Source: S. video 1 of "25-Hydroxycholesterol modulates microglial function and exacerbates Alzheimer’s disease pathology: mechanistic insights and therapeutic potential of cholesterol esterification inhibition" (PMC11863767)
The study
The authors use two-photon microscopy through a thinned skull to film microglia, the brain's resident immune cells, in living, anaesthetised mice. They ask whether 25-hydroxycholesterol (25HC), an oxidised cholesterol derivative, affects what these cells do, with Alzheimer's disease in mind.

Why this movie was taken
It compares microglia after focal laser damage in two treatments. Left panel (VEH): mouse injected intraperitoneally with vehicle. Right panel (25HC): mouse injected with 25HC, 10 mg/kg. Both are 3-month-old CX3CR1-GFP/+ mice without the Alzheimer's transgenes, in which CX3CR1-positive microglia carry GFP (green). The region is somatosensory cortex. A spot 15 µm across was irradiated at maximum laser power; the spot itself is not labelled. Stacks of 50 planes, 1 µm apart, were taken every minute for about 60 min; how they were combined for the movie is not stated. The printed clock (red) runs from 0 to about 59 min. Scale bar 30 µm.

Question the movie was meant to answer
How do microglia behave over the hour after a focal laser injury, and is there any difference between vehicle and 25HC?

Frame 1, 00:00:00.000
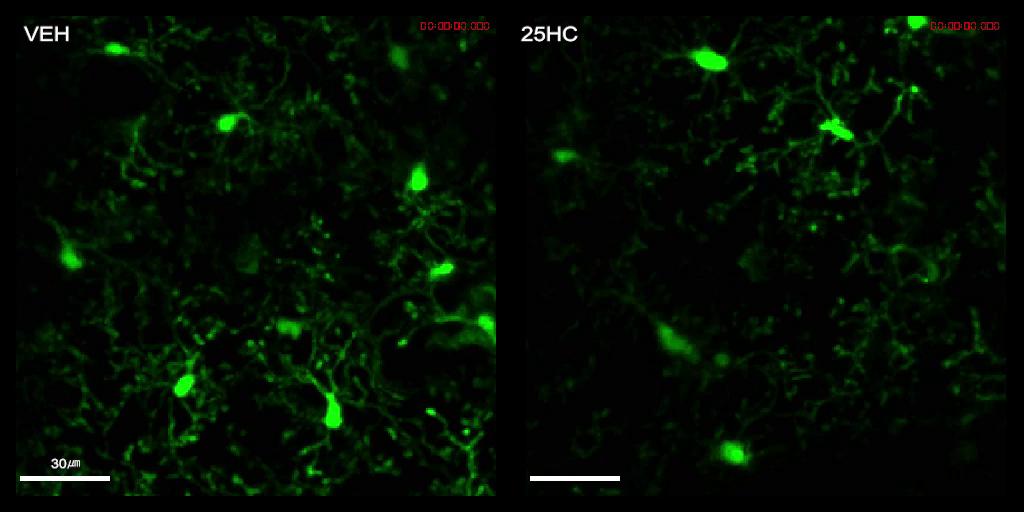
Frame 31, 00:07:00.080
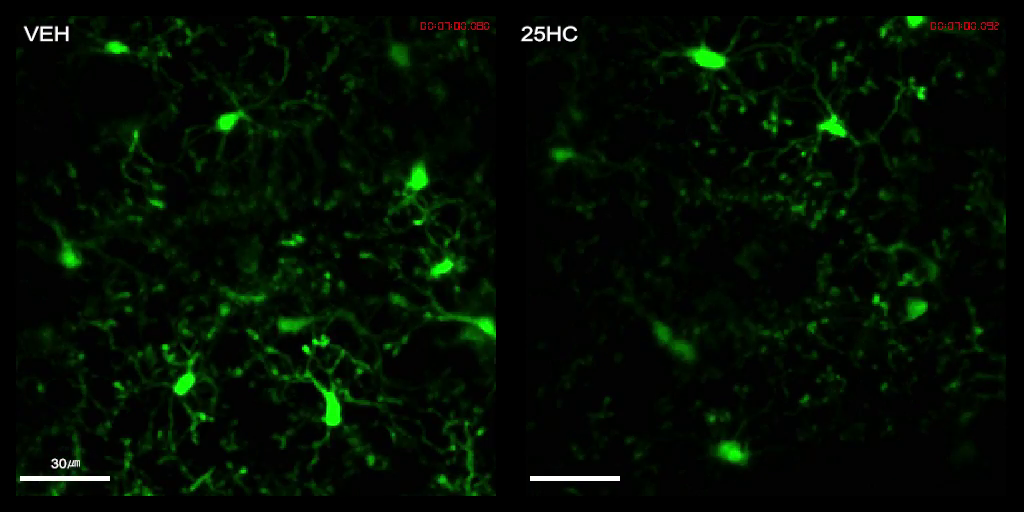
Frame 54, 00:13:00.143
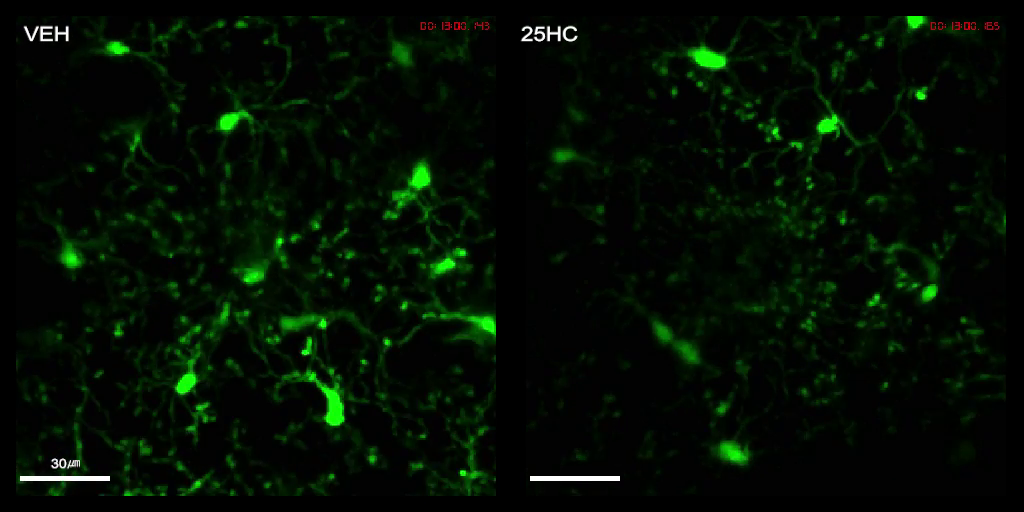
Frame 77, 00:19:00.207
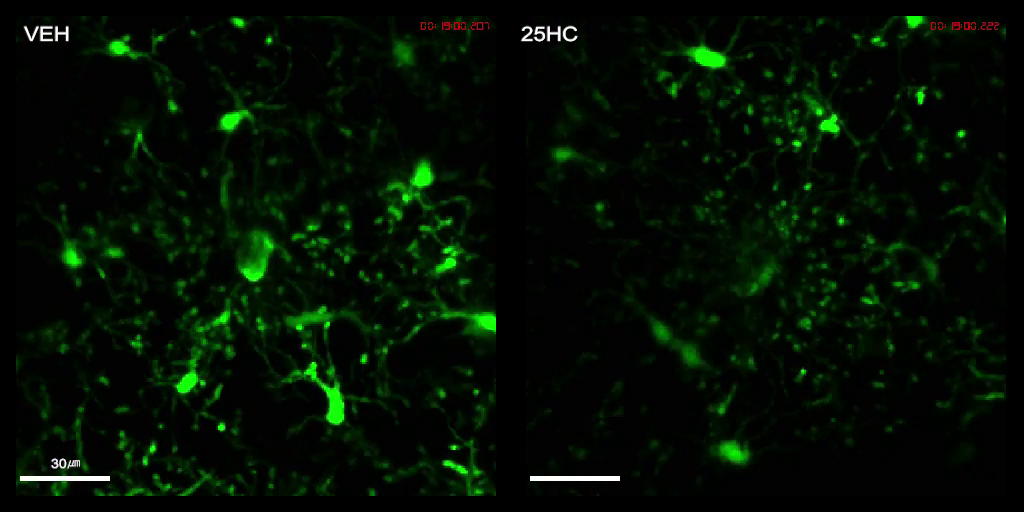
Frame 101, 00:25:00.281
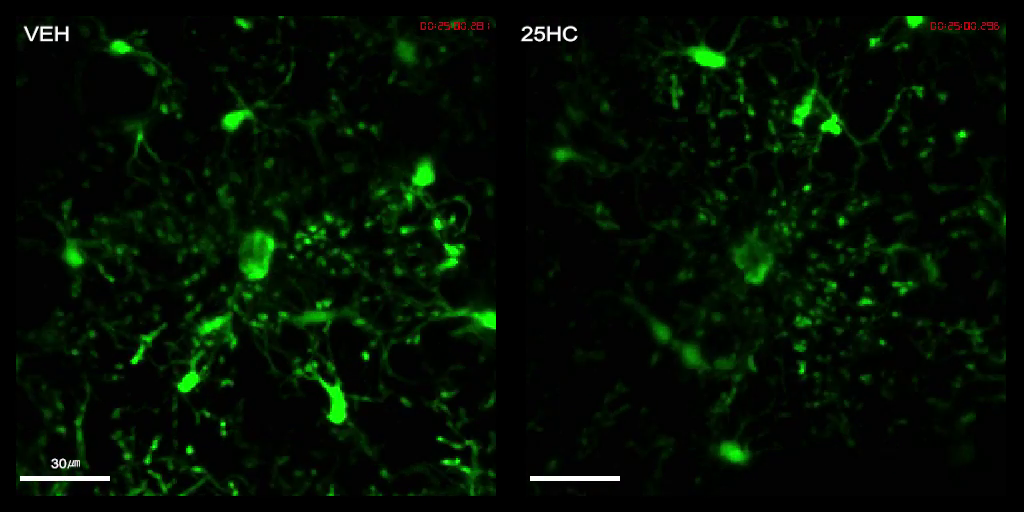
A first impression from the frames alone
A soma-sized GFP body travels out, returns along its path and disappears within 10 min. Seen: a compact body appears at about 6 min, elongates and travels about 15 µm by 12 min, rounds up, returns about 7 µm in one minute and is gone by 15 min, while neighbouring somata stay fixed. Established: CX3CR1-GFP also labels monocytes, which can crawl along vessel walls. Inference: it may be a patrolling monocyte or perivascular cell whose visit happens to follow the injury. A large detached process swelling is less likely but possible.

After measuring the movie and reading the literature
One stray roaming cell, possibly a blood monocyte
In one 25HC-treated mouse a single glowing body the size of a small cell wanders about 15 µm out and back over nine minutes near a laser wound and then vanishes; it looks more like a visiting blood cell than a resident microglial cell, but its identity was not tested.

What the body is, whether it was in a vessel, and whether the wound or the drug brought it could not be tested: there is no vessel dye, marker, single plane, pre-injury or sham film. The one indirect vessel test, looking for a dark lane beneath the track, gave no support.

What is seen is clear but is one event. Microglial somata normally stay put in the hour after a laser wound while their processes converge. In the 25HC panel one bright body of 21-38 µm² is present at 9 of 60 time points, minutes 6 to 14. It travels 15.6 µm, turns, and ends 2.6 µm from its start, averaging 3.8 µm/min. The reader's account holds, except that the return is about 13 µm over two minutes and partly beside the outward lane.

The loss is not a motion artefact: drift was under 1 px and the surrounding texture stayed 0.90 correlated. Arrival is less secure (0.77). No stalk is visible at the first and last two positions, but between minutes 8 and 12 it touches other GFP structures and its excess signal falls by about half.

The best reading is a whole migrating leukocyte (about 80%), probably a monocyte (about 60%). Loops, hairpins and detachment are published for patrolling monocytes, though in healthy microvessels they are usually faster. CX3CR1-GFP also marks NK, T and dendritic subsets. A swollen microglial process is the other main rival; the two likely examples in this movie build up over minutes and persist.

Similar bodies appear in 1 of 5 panels of the other movies: TG_Veh, a 5xFAD mouse without 25HC in its scheme, where one was followed at 3.6 µm/min before turning back. They are dimmer and may be another cell type. In all, 1 of 3 25HC-treated panels and 1 of 4 others show roaming bodies, which gives no ground for a drug effect. The body stays 56-61 µm from the wound throughout.

The paper does not mention it. Fig 2B samples the field at 0, 20, 40 and 60 minutes, either side of the visit; Figs 5 and 7 do the same for the other movies. Crawling CX3CR1-GFP monocytes inside CNS vessels are already published (PMC5332504), and a laser-lesion study found CCR2 loss did not change cell accumulation. This is a probable bystander, useful mainly as a reminder that a moving green cell in this reporter need not be a microglial cell.

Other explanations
1. Swollen or detached microglial process, about 15%: 2 persistent bodies in this movie (one by the upper 25HC soma, one VEH rod) build from or along processes over several minutes and remain. Ours arrives and leaves within a minute and leaves no branch, but planes are combined and a thin stalk could be hidden; rim contact at min 8-12 speaks for this rival.
2. Another GFP+ leukocyte (NK, T or dendritic cell), about 15%: CX3CR1-GFP marks subsets of these; nothing here separates them from monocytes.
3. Perivascular macrophage or juxtavascular microglia, about 5%: a resident should not appear and vanish in a minute.
4. Depth motion, display or splice artefact, about 3%: stable surroundings at the loss; weaker evidence at arrival.
5. 25HC effect: not supported. One body in 1 of 3 25HC-treated panels, and similar bodies in 1 of 4 panels without 25HC (drug status from the figure schemes); too few to compare rates.

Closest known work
Nearest: PMC5332504 (opened, passages): two-photon of CX3CR1-GFP+ monocytes crawling inside spinal cord vessels; in the naive mouse few crawlers with very limited displacement; some crawl against flow. Same reporter and kind of movement; differs in gfp/gfp mice, identified vessels, spinal cord, EAE, no laser wound.
PMC8485030 and PMC5742122 (opened, passages): reviews; patrolling monocytes in microvessels including brain, loops and hairpins, detachment; generally faster.
PMC4753285 (opened, passages): review; patrolling monocytes crawl in amyloid-positive veins, neutrophils crawl or invade in 5xFAD cortex; same kind as the TG_Veh bodies.
PMC13476746 (opened, passages): laser lesion in CX3CR1-GFP cortex, 4 h intervals to 72 h; losing CCR2 did not change accumulation. Same injury type; could not see a 9 min visit.
PMC10676133 (opened, only reference hits): abstract says CX3CR1-GFP monocytes transiently infiltrate after micro-occlusion.
LEFT AS NEW: only one unmarked instance seen minute by minute within 15 min of a cortical laser wound.

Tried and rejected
Drift, depth jump and repeated frames: rejected at the loss, only largely at arrival. Dark vessel lane under the track: tested, not supported. Movement toward the wound: not found. Later revisit: not found. Upper 25HC body and VEH rod as further examples: set aside, they build up and persist. Tracker on all seven panels recovered the known body but only min 37-40 of the TG_Veh track; the rest was found by viewing, so its negatives are weak. A paper linking 25HC to monocyte crawling: none in one search.

